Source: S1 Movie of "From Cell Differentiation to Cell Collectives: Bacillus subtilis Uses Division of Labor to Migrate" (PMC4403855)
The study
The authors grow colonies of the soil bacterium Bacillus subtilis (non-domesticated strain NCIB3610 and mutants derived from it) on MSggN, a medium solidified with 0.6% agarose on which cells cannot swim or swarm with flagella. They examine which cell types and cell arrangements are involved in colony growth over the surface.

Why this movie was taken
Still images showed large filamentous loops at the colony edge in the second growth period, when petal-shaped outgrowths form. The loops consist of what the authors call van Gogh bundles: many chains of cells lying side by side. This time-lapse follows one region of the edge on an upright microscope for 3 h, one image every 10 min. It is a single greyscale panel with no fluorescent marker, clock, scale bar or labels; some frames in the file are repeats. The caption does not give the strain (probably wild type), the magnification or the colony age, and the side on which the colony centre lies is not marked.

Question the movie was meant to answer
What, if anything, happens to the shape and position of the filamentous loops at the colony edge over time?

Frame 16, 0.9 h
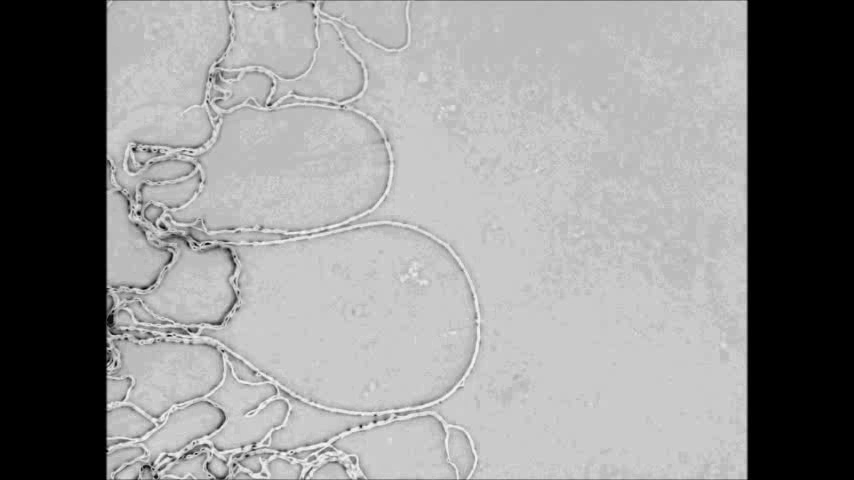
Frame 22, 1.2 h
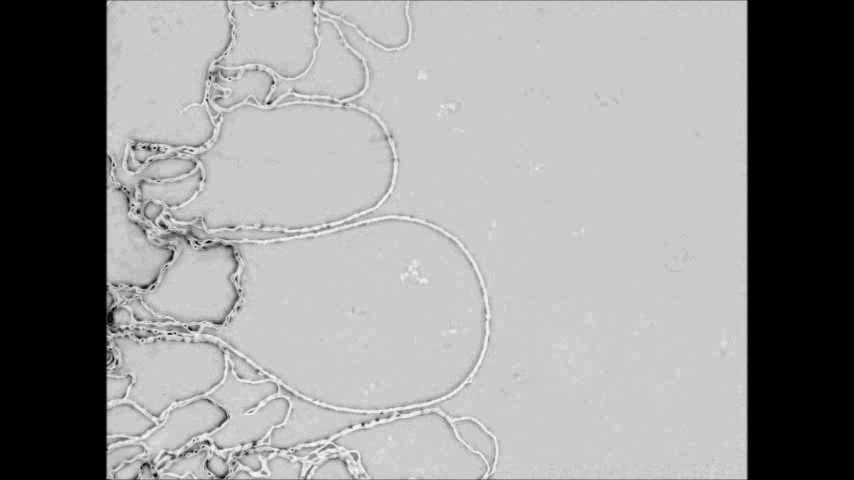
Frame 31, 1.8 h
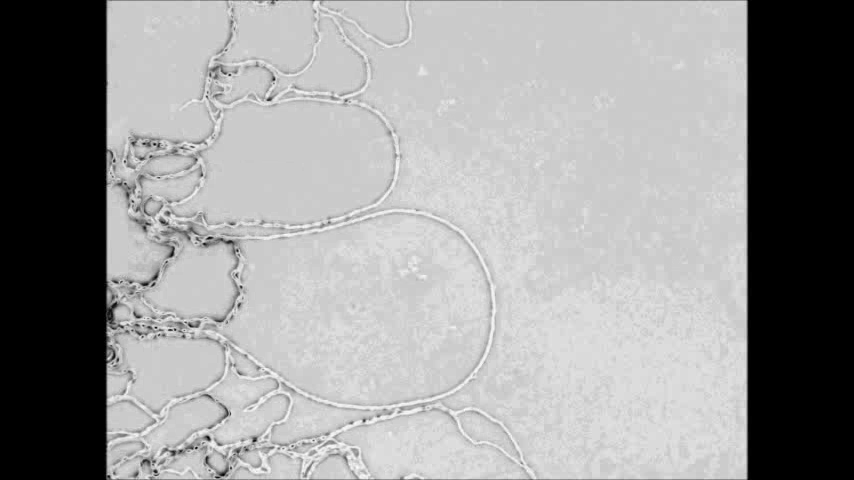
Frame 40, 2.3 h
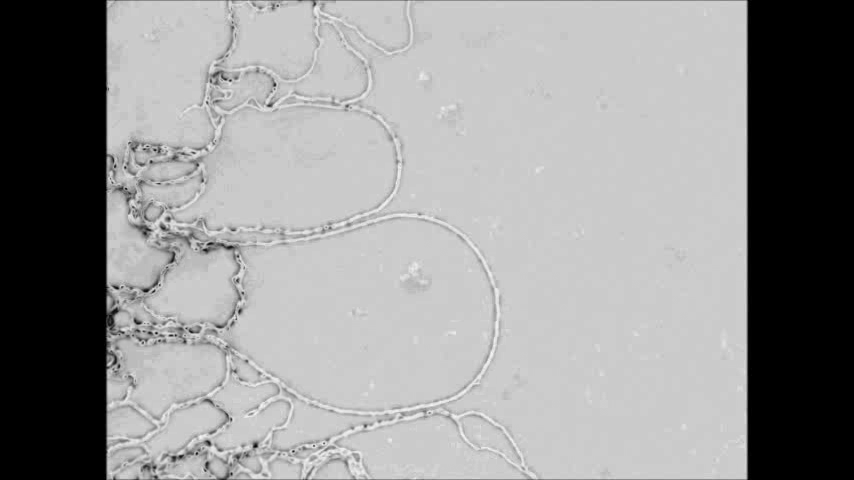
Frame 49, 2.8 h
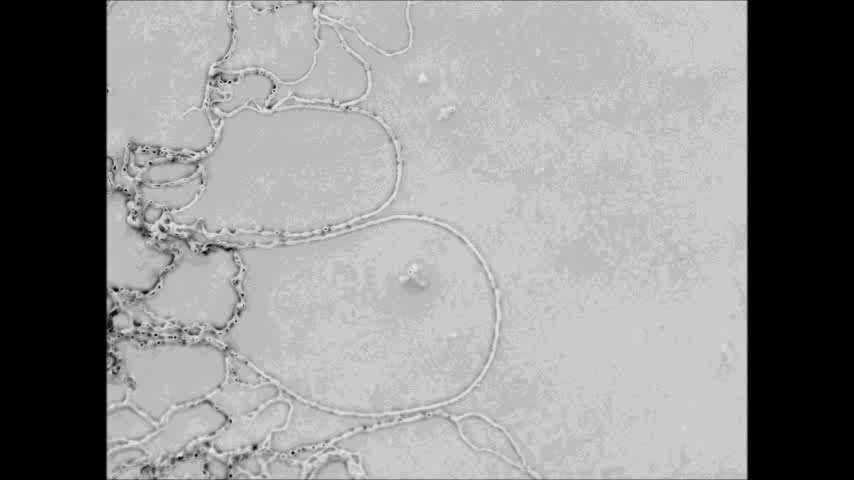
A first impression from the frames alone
Beaded, kinked texture appears at the base first and later along the arms. At 0.0 h most bundles look fairly smooth. By about 1.2 h the basal bundles carry many dark-centred dots and short bends, by about 1.9 h the upper loop's arm does too, and the larger loop's arm ripples only after about 2.3 h. The free fronts stay smooth. Inference: a mechanical transition may spread from confined, older bundle toward the frontier, with growth going into short-wave buckling or strand separation instead of advance. Drying that starts at the colony would give a similar order. All debris changes contrast around 2.3 h, so focus probably exaggerates the late part, but the beading starts earlier.

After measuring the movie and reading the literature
Bacterial loops roughen near the base, not front
In this one movie, growing loops of bundled Bacillus chains became dotted and slightly kinked near their bases while their leading curves stayed smooth, but a steady outward spread of the kinks, and its cause, could not be shown.

Outward spread of kinks, which the reader's mechanism needs, was tested and not shown. On the larger loop's upper arm the onsets at rising distance from the base are frames 49, 22 and 43; on the lower arm 28, 34 and 34. Four thresholds leave the upper arm out of order every time, and the late upper trace leaves the bundle at frame 52. Height, humidity and temperature tests cannot be run on this file.

What is seen is narrower. The 54 frames hold 18 distinct images. On the one loop traced well, all 6 bins within 50 px of the base roughen and 0 of 11 bins farther out do; a loose threshold adds 1 of 10. The front stays smooth. In the basal trunk dark dots go from 12 to 27 and then 18, but this is 1 of 14 boxes; other basal boxes are flat or fall. Very dark pixels rise about fivefold in the basal band and not farther out. The inner crumpled loop was rough nearly from the start. The upper loop shows humps and rings by eye, some well beyond 50 px from its base, without usable timing. Contrast falls by half late, and the dot detector misses rings visible by eye, so counts are weak in both directions.

Is growth diverted into kinks instead of advance? The data do not support it. Marks along the arc separate, so the bundle lengthens along its length, but this slows from 9.6% to 2.1% per hour, and the smooth front section slows from 7.9% to 2.4%. Slowing appears in 11 of 12 tracked intervals; the other is a tracking slip. Which came first is unclear: most arm onsets follow the slowing at about 1 h, but trunk dots begin to rise before or during it.

Cause is untested. Compression from growth against drag, strongest where a loop is held, is the leading inference (about 45%). Drying or cooling (30%) would also slow growth and act from the colony side. Focus and tracking (20%) could explain much of the arm result.

The nearest paper I opened, PMC6533293, shows friction-built compression buckling single B. subtilis chains on agarose. The source paper says growth compresses filaments into folds, and its Figs 8 and 10 show crooked inner bundles behind smoother loops. Only the time course in one loop is left as new. I score it low. A focal-stack time-lapse in a humid, warm chamber over many loops, with drag varied, would decide.

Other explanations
1. Drying, cooling, or loss of nutrient or surfactin, from the colony side (about 30%). For: plates grow at 37 C, stage conditions were not found in the passages read; stretch slows in 11 of 12 intervals. It would also give base-first darkening. Against as sole cause: the arc keeps lengthening (669 to 701 px), so bundles do not simply shrink. It can act together with compression by raising drag.
2. Focus, processing and tracking (about 20% as the main cause of the arm result). For: front contrast halves; basal traces leave the ridge late; only 1 of 14 boxes gains dots. Against: the trunk and dark-pixel rise is mostly complete by frames 19-25, when front contrast was 26-30; blurring frame 1 does not add trunk dots (loose count 24 to 20 or 13), though blur is not true defocus; arm kinks are also visible by eye.
3. Pushing by crowded inner bundles touching the arm bases (about 5%). Not testable here.

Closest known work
Nearest: PMC6533293 (opened, buckling section read): B. subtilis 168 single chains on agarose; friction builds compression toward the centre; local buckling above 138 +/- 26 um; simulated vertical lifting near defects. Same kind of mechanism; differs in free single chains at 21 C, not anchored multi-chain bundles. What is left as new is only the time course: near-base roughening of anchored loops with a smooth front, in 1 well-measured loop.
PMC4403855 (source, opened in passages): same loops, compression and folding stated, inner/outer contrast visible in stills; no time course.
PMC13506060 (opened in passages): chains in a liquid crystal buckle locally from drag-built compression, including pinned chains; different medium and non-motile cells.
PMC12106844 (abstract only, not opened): E. coli interior verticalization; loosely related.
Searches in checks returned no paper on base-first kinking of such loops.

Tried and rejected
Outward spread along each arm: not robust. My earlier statement that both arms follow base-first order is withdrawn. Two path tracers drifted, one crashed; the contour tracer is good on the large loop's front, poorer at its bases late, and unreliable on the upper loop. Spot, ring and top-hat detectors failed the visible positive control and are not evidence either way; a check printed nothing. The Hessian detector rises in the trunk but not on the visible bottom-bundle control (17 to 13 loose, 8 to 6 strict), so it misses real rings as contrast falls and its flat counts elsewhere are weak evidence. Centreline intensity variance rises clearly only at the lower arm base (9.9 to about 18) and in part of the upper loop arm (9.8 to 14.4, then 12.9), and falls or is flat in most bins. Debris registration failed, so drift was judged by eye.

